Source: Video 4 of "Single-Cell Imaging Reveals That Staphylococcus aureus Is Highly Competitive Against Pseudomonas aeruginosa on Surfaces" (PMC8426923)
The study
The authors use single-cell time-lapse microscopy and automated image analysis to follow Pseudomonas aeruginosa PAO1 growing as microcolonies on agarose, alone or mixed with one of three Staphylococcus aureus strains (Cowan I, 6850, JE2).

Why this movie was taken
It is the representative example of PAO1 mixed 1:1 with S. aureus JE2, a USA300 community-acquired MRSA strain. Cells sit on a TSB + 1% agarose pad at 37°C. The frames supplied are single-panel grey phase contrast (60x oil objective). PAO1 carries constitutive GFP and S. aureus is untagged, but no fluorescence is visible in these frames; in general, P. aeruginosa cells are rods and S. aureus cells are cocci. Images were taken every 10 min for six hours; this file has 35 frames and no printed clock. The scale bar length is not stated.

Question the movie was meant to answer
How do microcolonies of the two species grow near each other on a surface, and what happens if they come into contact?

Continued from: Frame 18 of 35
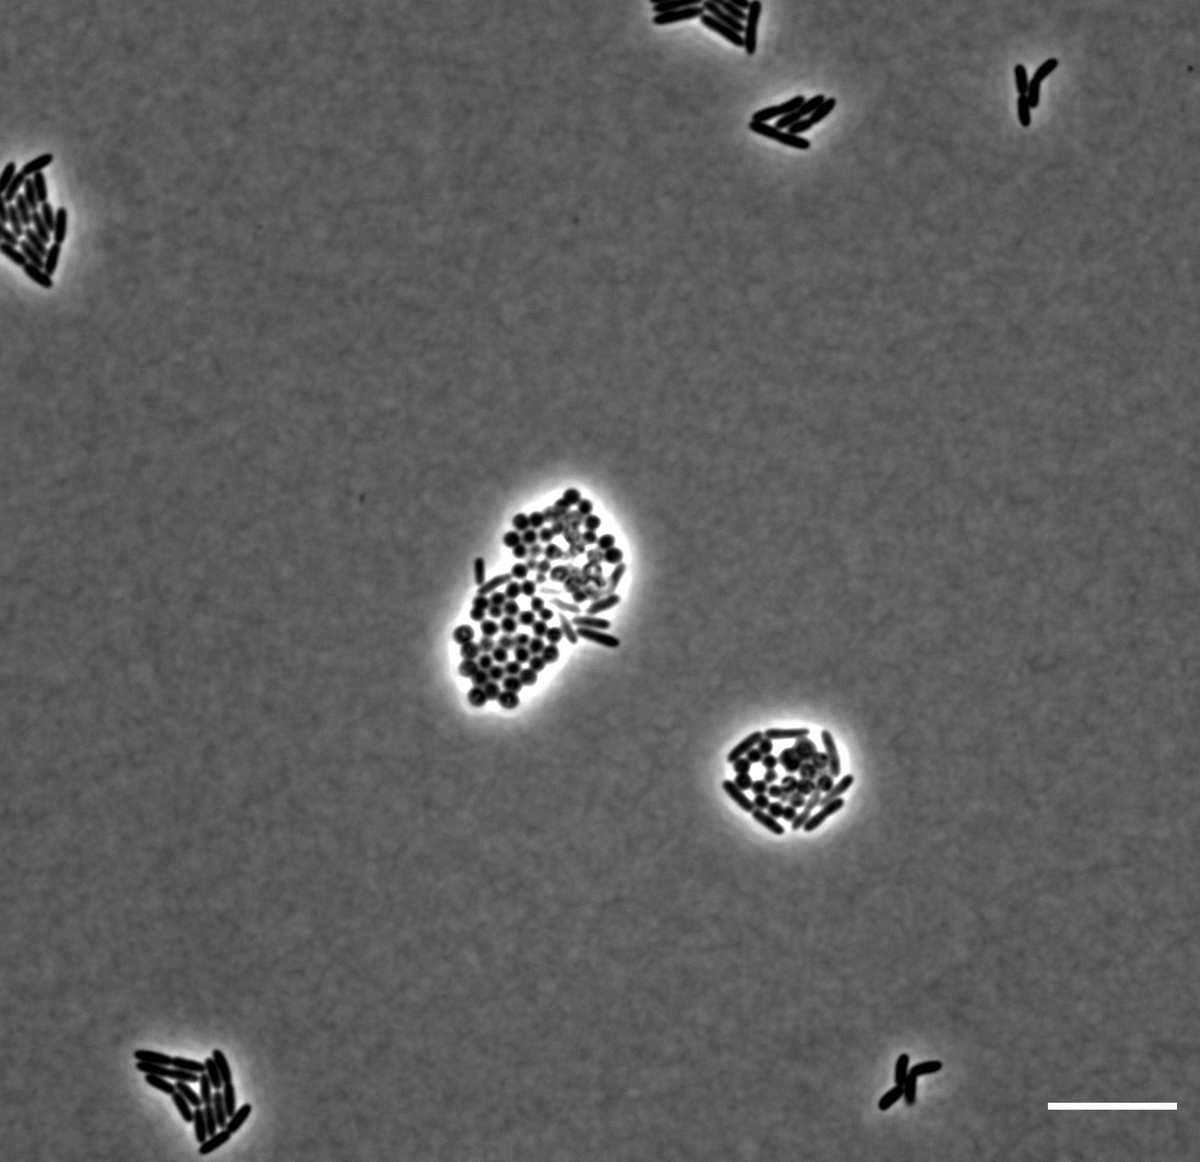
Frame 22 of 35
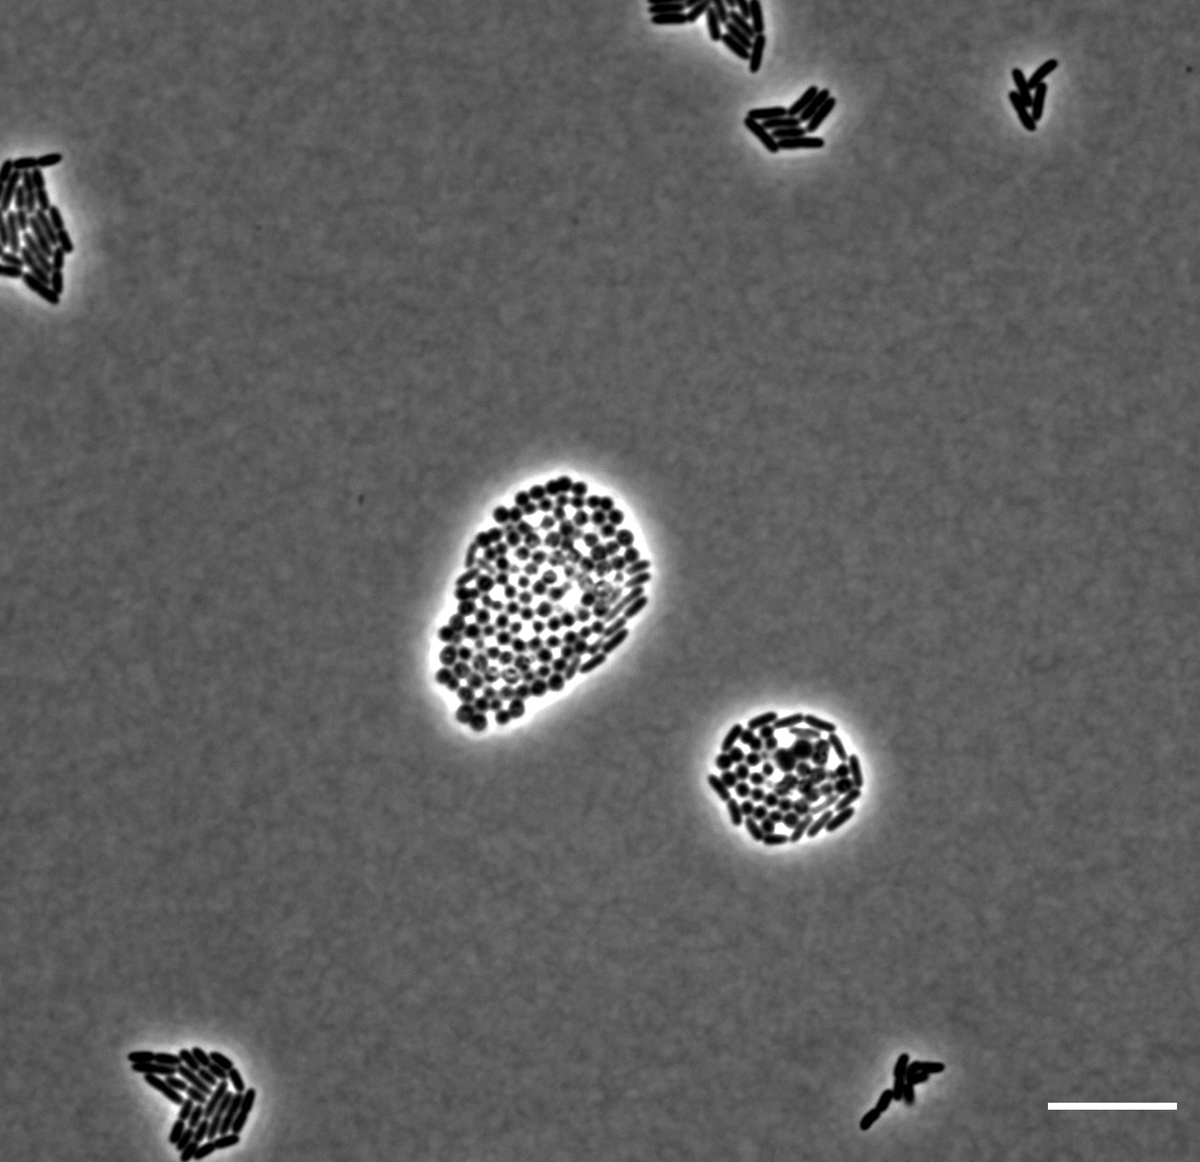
P. aeruginosa growth nearly stops across the whole field, while the touching microcolonies settle into one rounded, mixed colony. Distant rods gained about a fifth in area every ten minutes until just after the last note, then only about 1 to 5%, and most divisions paused. The mixed colonies slow too, to about 5% per ten minutes. Because rods far from any coccus stop as sharply, a shared limit such as falling oxygen or a used-up nutrient is likelier than contact inhibition. P. aeruginosa growing alone in the same study's companion movie slows just as abruptly at a similar time, so S. aureus is not needed for it.

Most rearrangement came within the first ten minutes: S. aureus closed much of the seam between its merged clumps, and the P. aeruginosa rods jutting from it swung flat along the outer edge. On the opposite side, the small stalled rod tipped into the notch and lay along the edge, beside the two daughters of the rod that had crossed the seam. It moved without clearly growing, so surface tension in a shared liquid film probably pulled it in, although pili remain possible.

Around the lower-right cocci, rods divided into about one and a half times as many shorter cells, and the enclosed cocci also multiplied. Many pale upper cocci look dark again, strengthening the focus or height explanation, and neither clump shows spreading lysis. S. aureus fills the interior, and rods mostly occupy its margin.

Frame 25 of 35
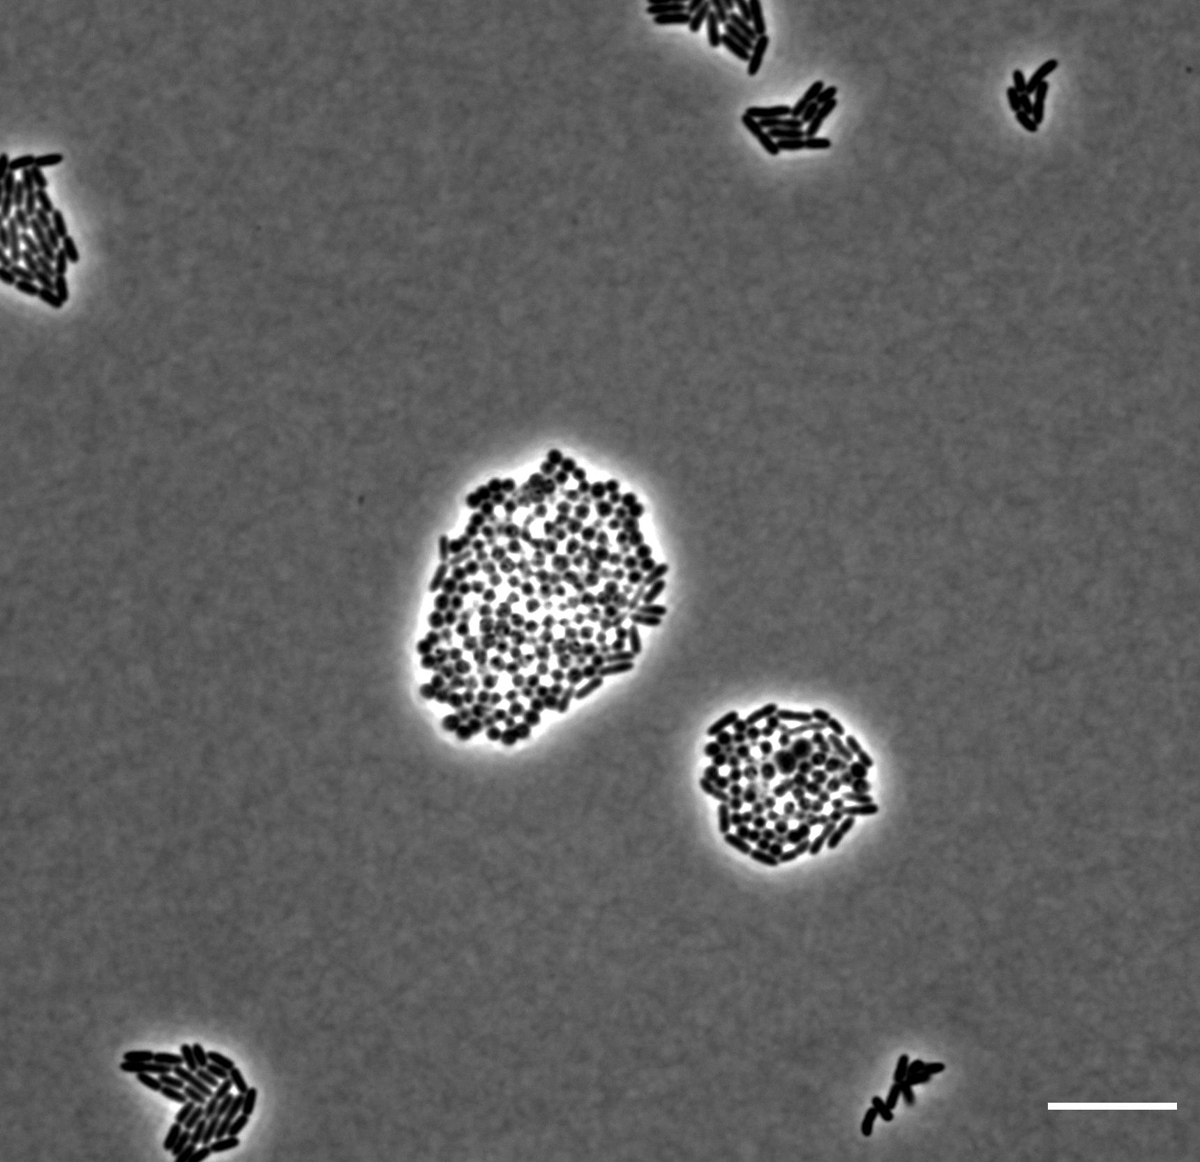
S. aureus has recovered from the shared slowdown and P. aeruginosa has not, so staphylococcal growth now pushes the mixed colonies out of their rounded shape. Each mixed colony covers roughly 40% more area than half an hour ago, and the interior fills with more cocci. At the top of the larger one, cocci push out into a peak with an indentation beside it, so the smoothing I described was temporary. Uneven division among attached cocci probably now outweighs surface tension. Along its flank, rods that lay flat along the edge tilt until several point outward, probably pushed by cocci behind them, though twitching could contribute. The smaller colony's ring also loosens, with cocci exposed at its margin.

The rods' own growth stays low. Distant colonies gain only about a tenth in area, although one nearby group kinks where a rod seems to have divided. Rods far from cocci are as slow as before, so a shared limit such as oxygen remains likelier than contact inhibition; S. aureus can ferment, which could explain why it resumes. I see no spreading lysis of cocci.

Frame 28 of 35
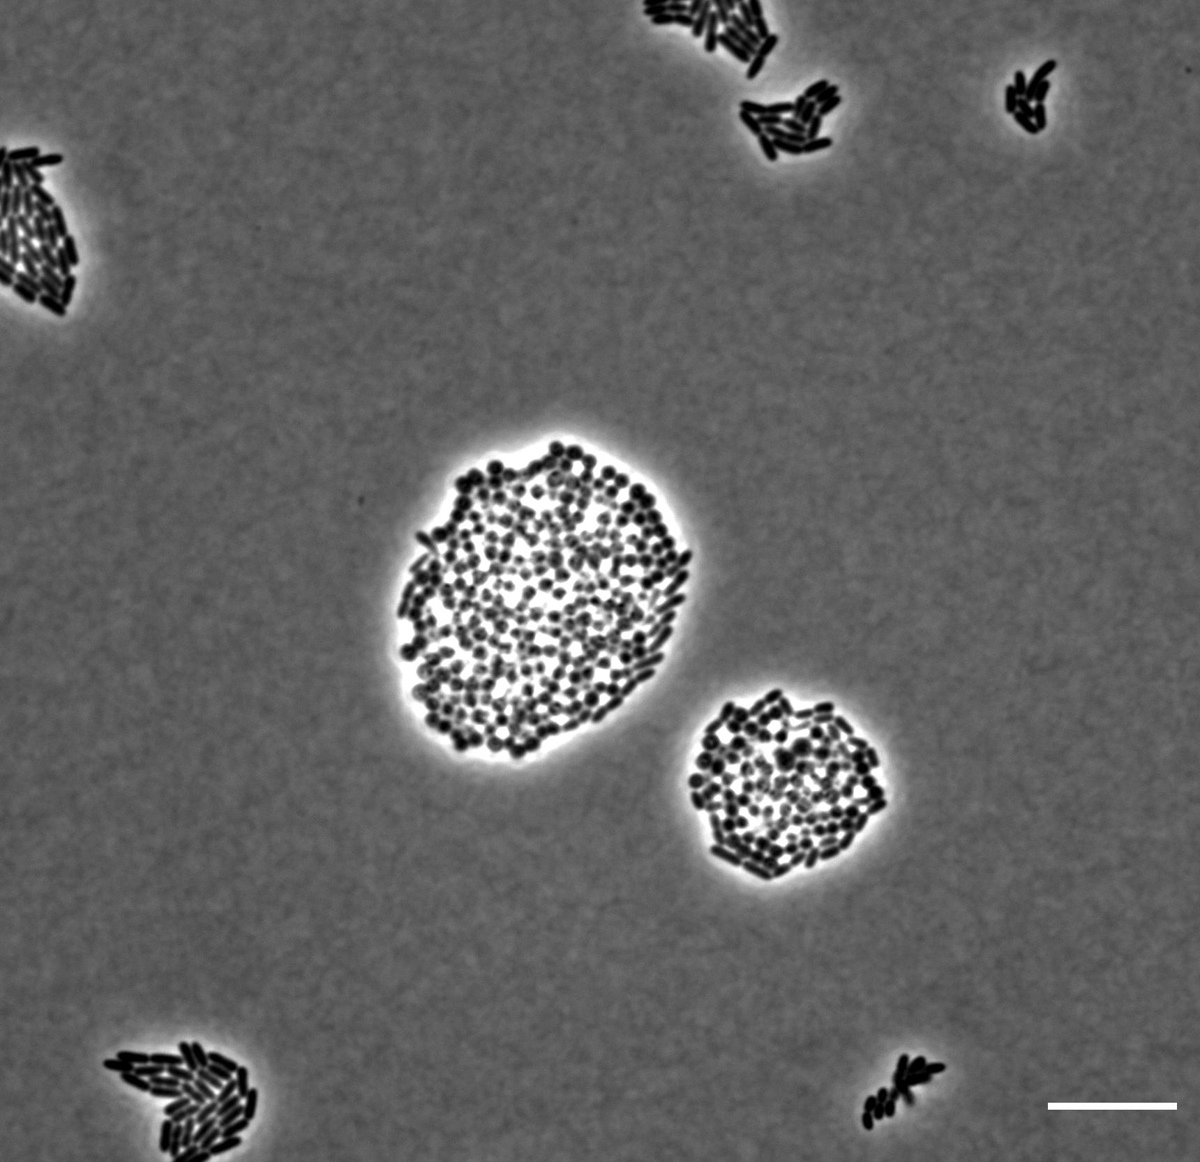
S. aureus keeps driving the mixed colonies outward, each covering roughly a quarter to a third more area with many more cocci inside. On the larger colony, the flank rods that pointed outward fold back within ten minutes, then lie obliquely, overlapping along a smoother edge. So the outward tilt I described was transient. Growth probably jostles the rods while the shared liquid film pulls them back.

On the opposite flank, the three short rods left there by the seam-crossing rod and the stalled one are now about four, as one lengthened along the edge and appears to have divided, while another tips outward. They cross and change places between frames, so whether the stalled rod has resumed growth cannot be told.

In the smaller colony, cocci interrupt the rod ring further, so S. aureus is not caged. Distant P. aeruginosa gain only about a tenth in area; one group folds into short, stacked rods, suggesting division is outpacing elongation as growth slows. Interior cocci look paler, but they remain distinct and the colony expands, so height or focus is likelier than lysis.

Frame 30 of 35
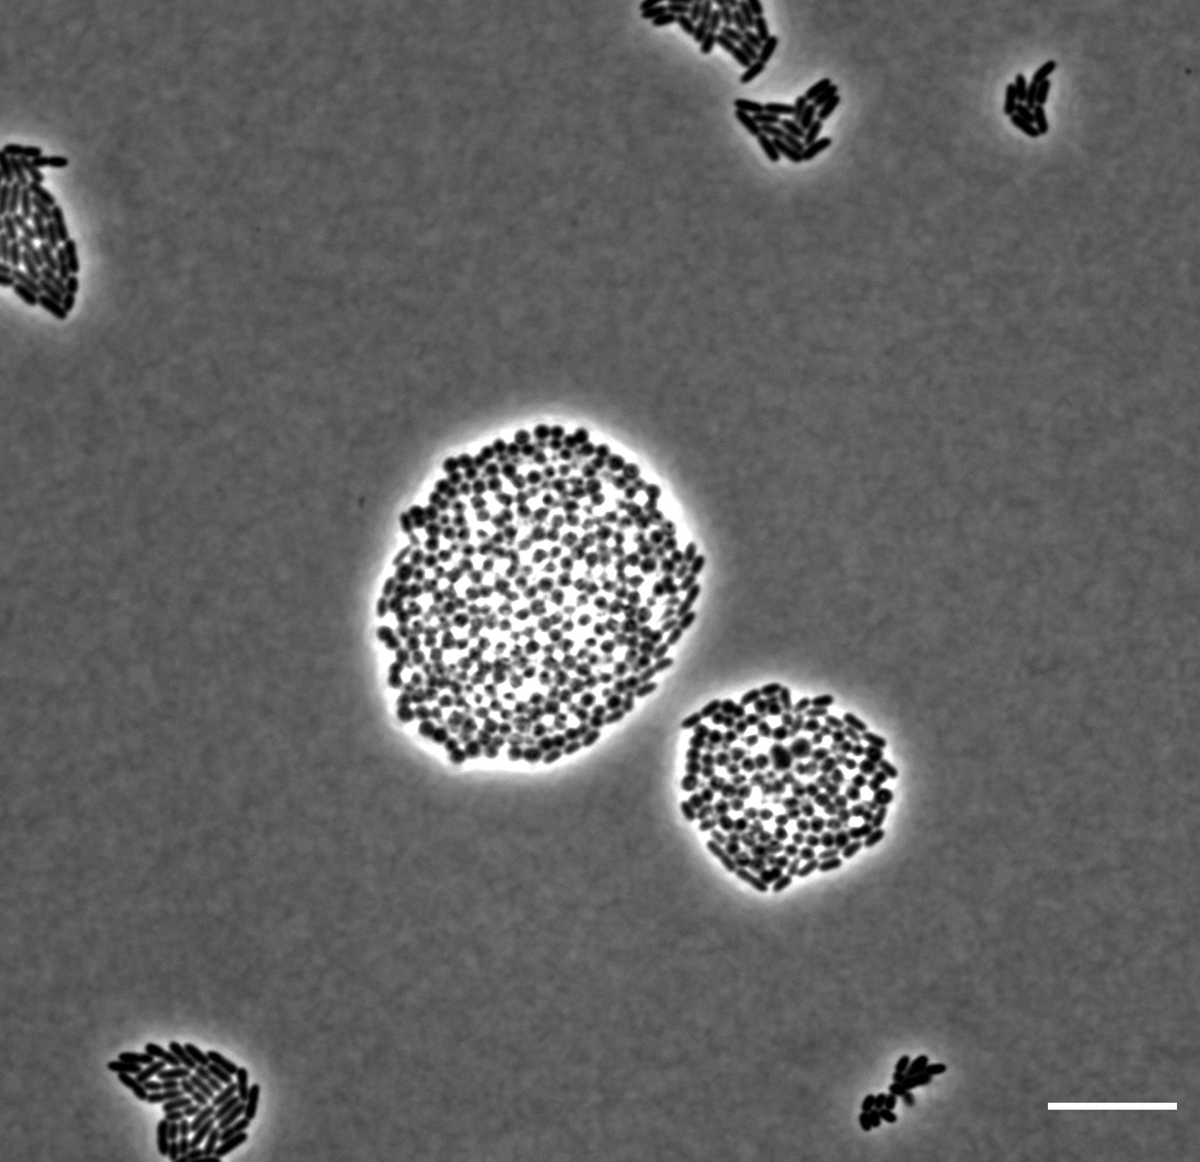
S. aureus keeps up a steady expansion: each mixed colony covers about a quarter more area after twenty minutes, at or slightly above its previous rate. In the larger colony, cocci fill the indentation beside the peak, mostly within the first ten minutes, and the outline is rounder again. Local division probably pushed cells into the gap while surface tension in the shared liquid film evened the edge. The rod that tipped outward on the left flank no longer sticks out, and cocci now bulge beside its former position.

P. aeruginosa on the opposite flank remains oblique and becomes more loosely spaced, probably because cocci growing behind it stretch the margin faster than the rods can fill it. The two mixed colonies approach each other but do not touch, and growth alone can account for this.

Distant rods add little area, though one small group folds into a tighter stack. Their slowness still argues against contact inhibition. Cocci stay distinct, with no spreading lysis, even beside rods.

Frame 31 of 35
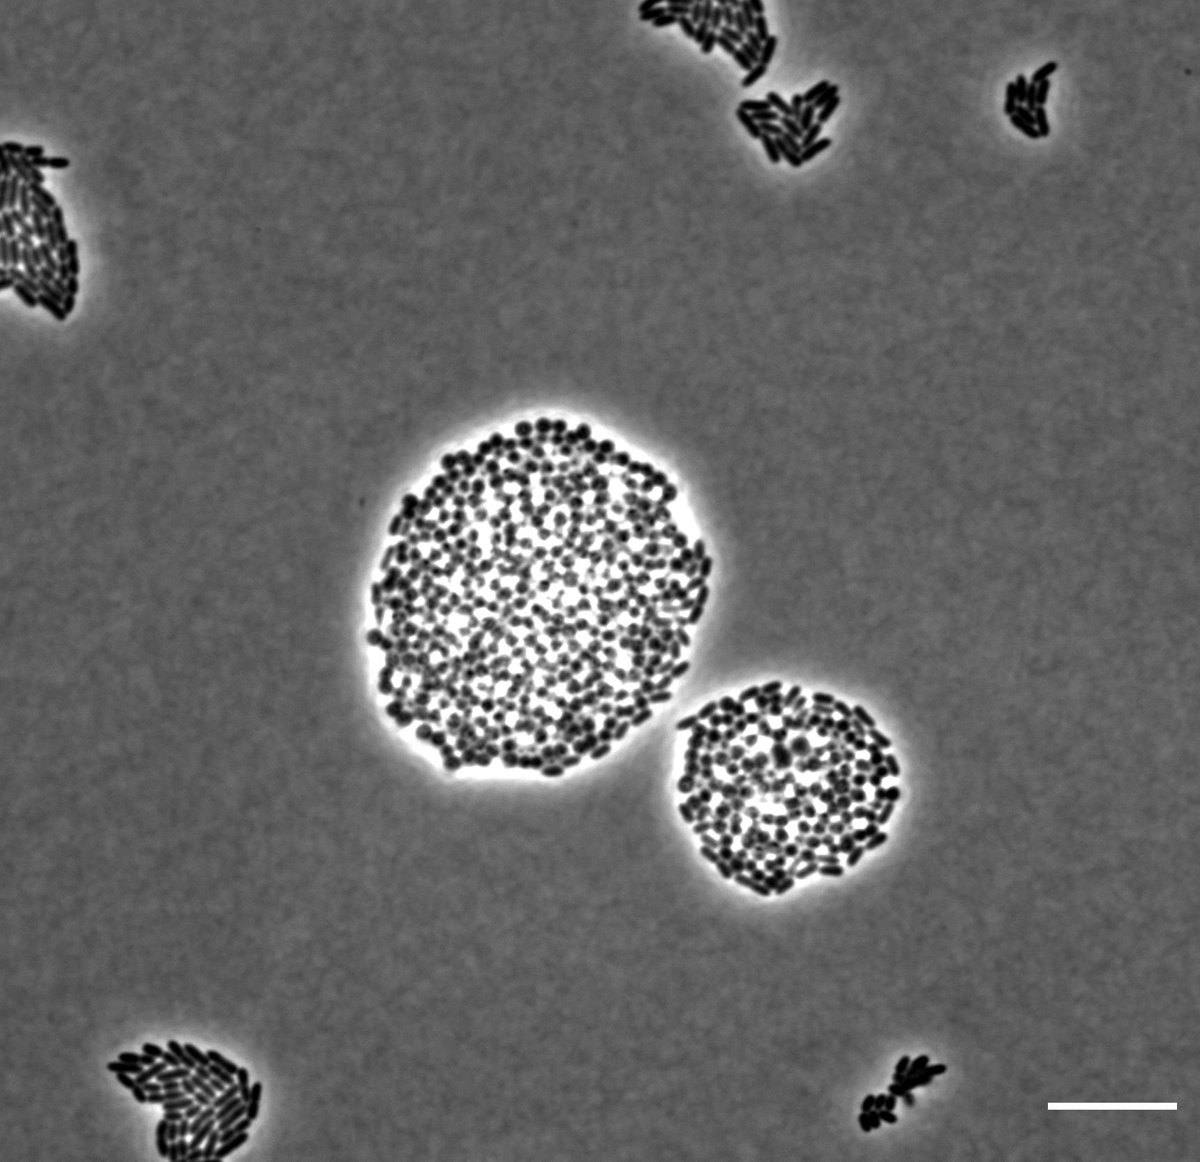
S. aureus division keeps enlarging both mixed colonies, each by about a tenth in area, so expansion continues at roughly its recent pace. The gap between the colonies has narrowed to about one rod length, with rods on both facing margins, but they do not clearly touch.

On the larger colony's facing flank, the rods separate into loose groups and one now tilts inward among cocci, as expected if the margin stretches faster than P. aeruginosa divides. Cocci push out beside this flank and along the lower edge. Smooth bright borders span the recesses between protruding cells, probably the edge of the shared liquid film, though phase halo contributes. This fits surface tension holding cells together while growth roughens the outline.

In the smaller colony, two thick, dark cocci persist near the centre, possibly sitting above their neighbours. Distant P. aeruginosa barely enlarges, so slow growth still isn't confined to contacted rods. No spreading lysis appears.

